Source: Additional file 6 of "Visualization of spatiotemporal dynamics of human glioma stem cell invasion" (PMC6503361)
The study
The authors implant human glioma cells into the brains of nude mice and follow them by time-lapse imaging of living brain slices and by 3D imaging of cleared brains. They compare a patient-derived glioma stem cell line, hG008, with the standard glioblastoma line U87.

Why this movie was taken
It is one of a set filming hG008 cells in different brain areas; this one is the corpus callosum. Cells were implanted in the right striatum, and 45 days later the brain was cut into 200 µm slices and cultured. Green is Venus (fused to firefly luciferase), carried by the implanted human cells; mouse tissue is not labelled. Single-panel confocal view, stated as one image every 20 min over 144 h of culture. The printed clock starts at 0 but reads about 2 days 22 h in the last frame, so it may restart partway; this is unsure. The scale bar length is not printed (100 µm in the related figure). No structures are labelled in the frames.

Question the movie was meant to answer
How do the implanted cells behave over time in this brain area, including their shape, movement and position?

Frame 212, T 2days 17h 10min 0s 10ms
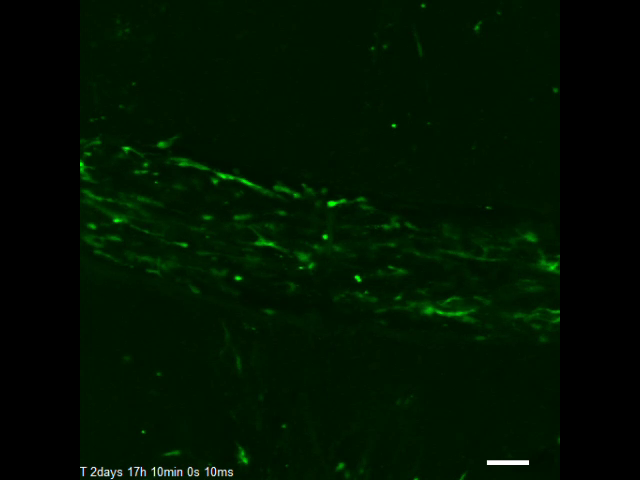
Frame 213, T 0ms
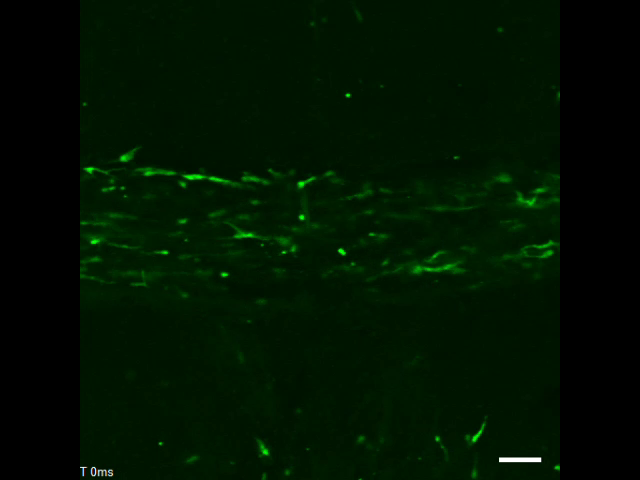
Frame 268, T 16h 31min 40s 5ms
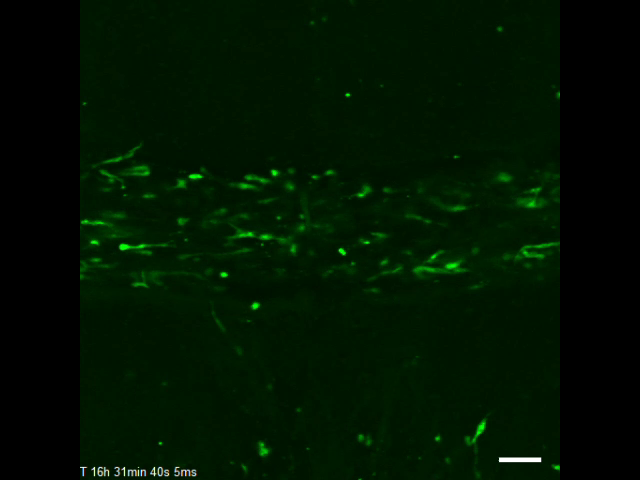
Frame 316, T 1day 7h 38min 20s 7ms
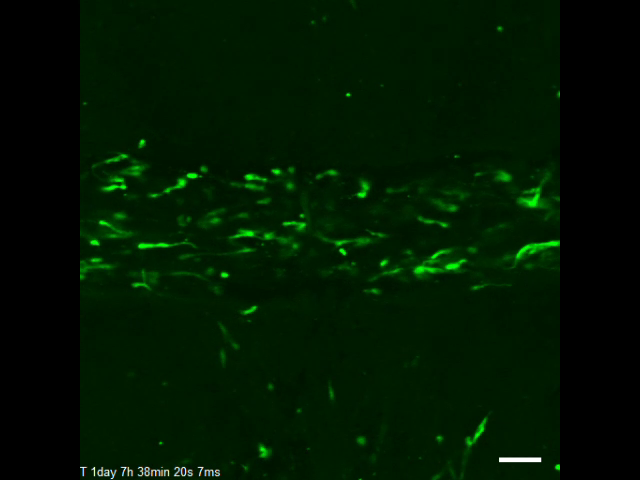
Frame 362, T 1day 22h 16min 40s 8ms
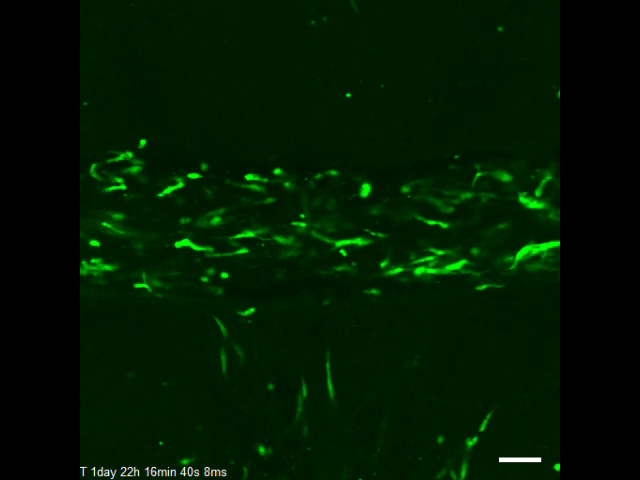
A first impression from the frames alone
A loop of glioma processes around a dark space closes up into a large Venus-bright mass. Seen: around the clock restart, two bright curved strands enclose a dark gap. A fine arc-shaped process at the inner end runs across the axons. Between about frames 276 and 326 the strands thicken and merge, and by the end they form one of the largest and brightest bodies in the field. The notes do not describe this. Inference: cells may be wrapping a vessel or another unlabelled structure and then accumulating on it, forming a local cluster or multicellular hub. Growth, convergence, rising into focus and display saturation could all contribute.

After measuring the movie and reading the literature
Looped glioma process folds up; bright mass follows
In a cultured mouse brain slice, a hairpin-shaped human glioma process at the edge of the picture folds shut over about nine hours, and the same spot later brightens into the largest saturated patch in view; what causes either change could not be tested.

The decisive tests cannot be run on this clip: no nuclei, no vessel label, no z-stacks, and a saturated display. The cause of what follows is untested.

Human glioma cells in the corpus callosum lie as long bodies and fine processes along the axons. At the right edge of the field one structure differs: a hairpin of two bright arms joined at the inner end. It is there before the scene jump at frame 213, so the join did not make it. The arms are about 20-24 µm apart if the bar is 100 µm.

The first reader described the sequence correctly. The gap closes mainly between frames 286 and 316, about nine hours by the printed clock. As it closes, the lower arm shortens by about 17 µm. The loop is open on one side, so nothing is shown to be encircled. An earlier loss of the arm's outer end is less clear: it partly fades in place, which could be a change of focus or a second cell.

The mass comes later. At frame 326 the structure is still a thin strand; its saturated area goes from 224 pixels at frame 376 to 553 at frame 439, the largest in the field. Signal there rises about six-fold, against 2.5-fold in the rest of the tract, but other windows rise up to 8.7-fold. One unsaturated cortical spot stays flat, while another reference spot, in the tract, rises. One small neighbouring body joins. Net gain in cells is possible, not shown.

One further loop in the same movie is easier to read: a cell body shortens along a bowed process until two cells form a Y-shaped bright body. That makes two events, both chosen by eye. Against a general rule, only 1 of 4 enclosed gaps in this movie with full follow-up was filled, by a count that missed the index loop. I favour ordinary process remodelling, then local brightening, at about 60%; overlapping cells at different depths and vessel wrapping remain open.

Late masses also form in two of three other hG008 movies, on branched trunks that could be vessels. The paper prints this field at 144 h and reports to-and-fro movement, long pseudopods and perivascular cells; the text I read mentions no loop. Gathering on vessels in slices is known. What is new is one description.

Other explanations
(a) Wrapping of a vessel or other structure, then build-up on it: about 12%. Untested, as nothing labels a vessel. For: a 20-24 µm gap would fit a small vessel; masses on branched trunks in the striatum and SVZ movies look scaffold-like; the paper finds hG008 near CD31 vessels. Against: the loop is open, an arm shortens, and no dark core remains, though saturation and projection could hide one.
(b) Two unrelated cells at different depths in projection: about 20%. Untested without z-stacks. For: the outer lower end fades in place and the arms differ in brightness. Against: a continuous bend joins the arms at x 520-526 over many frames.
(c) Focus rise, Venus rise or saturation alone: about 8% as the whole story; very likely a contributor to the mass. For: the tract rises about 2.5x and saturation rises in the movies measured; one of the reference spots also rises. Against: the arms change position before much saturation; the local rise exceeds the tract median; one unsaturated cortical spot is flat.
(d) A multicellular hub or dividing nest: cannot be tested; could overlap the second phase of any reading above.

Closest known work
Nearest opened: PMC6503361 (source paper, most of text): same cells and movie; to-and-fro movement, long pseudopods and perivascular cells are reported. What is left as new is only the description of this one loop closing and the later mass at its place.
PMC7012982 (opened, passages): review of vessel co-option in slices, including clusters of glioblastoma cells on vessels. Same: cells gather on a structure in slices. Differs: vessels seen there, none labelled here.
PMC4959755 (opened, passages): confocal time-lapse of glioblastoma stem-like cells in rat slices, with stalling at division. Differs: no loop in the passages read.
Not opened, abstract openings only: PMC11387418 (perivascular invasion preferred in corpus callosum), PMC11095212 and PMC9232499 (oncostreams), PMC6818150 (U251 in slices, vessels versus white matter). Leads, not tests; PMC11095212 was requested but not read because the call limit was reached.

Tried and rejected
Splice: one jump, frame 213; the arch is present before it. About 127 near-identical consecutive frames, so file frames are not independent.
Global gain: only 1 of 4 reference spots is a good unsaturated control, and it is flat; 1 tract spot rises.
Uniqueness: other tract windows gain up to 8.7x; median window gain is 6.0x in striatum, 3.5x in SVZ, 1.3x in cortex.
Gap count, using times with a full 30-frame follow-up (frame 430 left out): filled in main 1 of 4, striatum 16 of 43, SVZ 36 of 69, cortex 1 of 2. The same gap may be counted more than once. It is a poor test: it does not separate folding from brightening, and it missed the index hairpin (0 found in the main movie at frames 216-310). My earlier wording that gaps mostly persist does not hold for the SVZ movie, where just over half were filled.
Tip detector: failed for frames 213-231, and after about 315 it follows the upper arm (540), so only 237-309 is used.

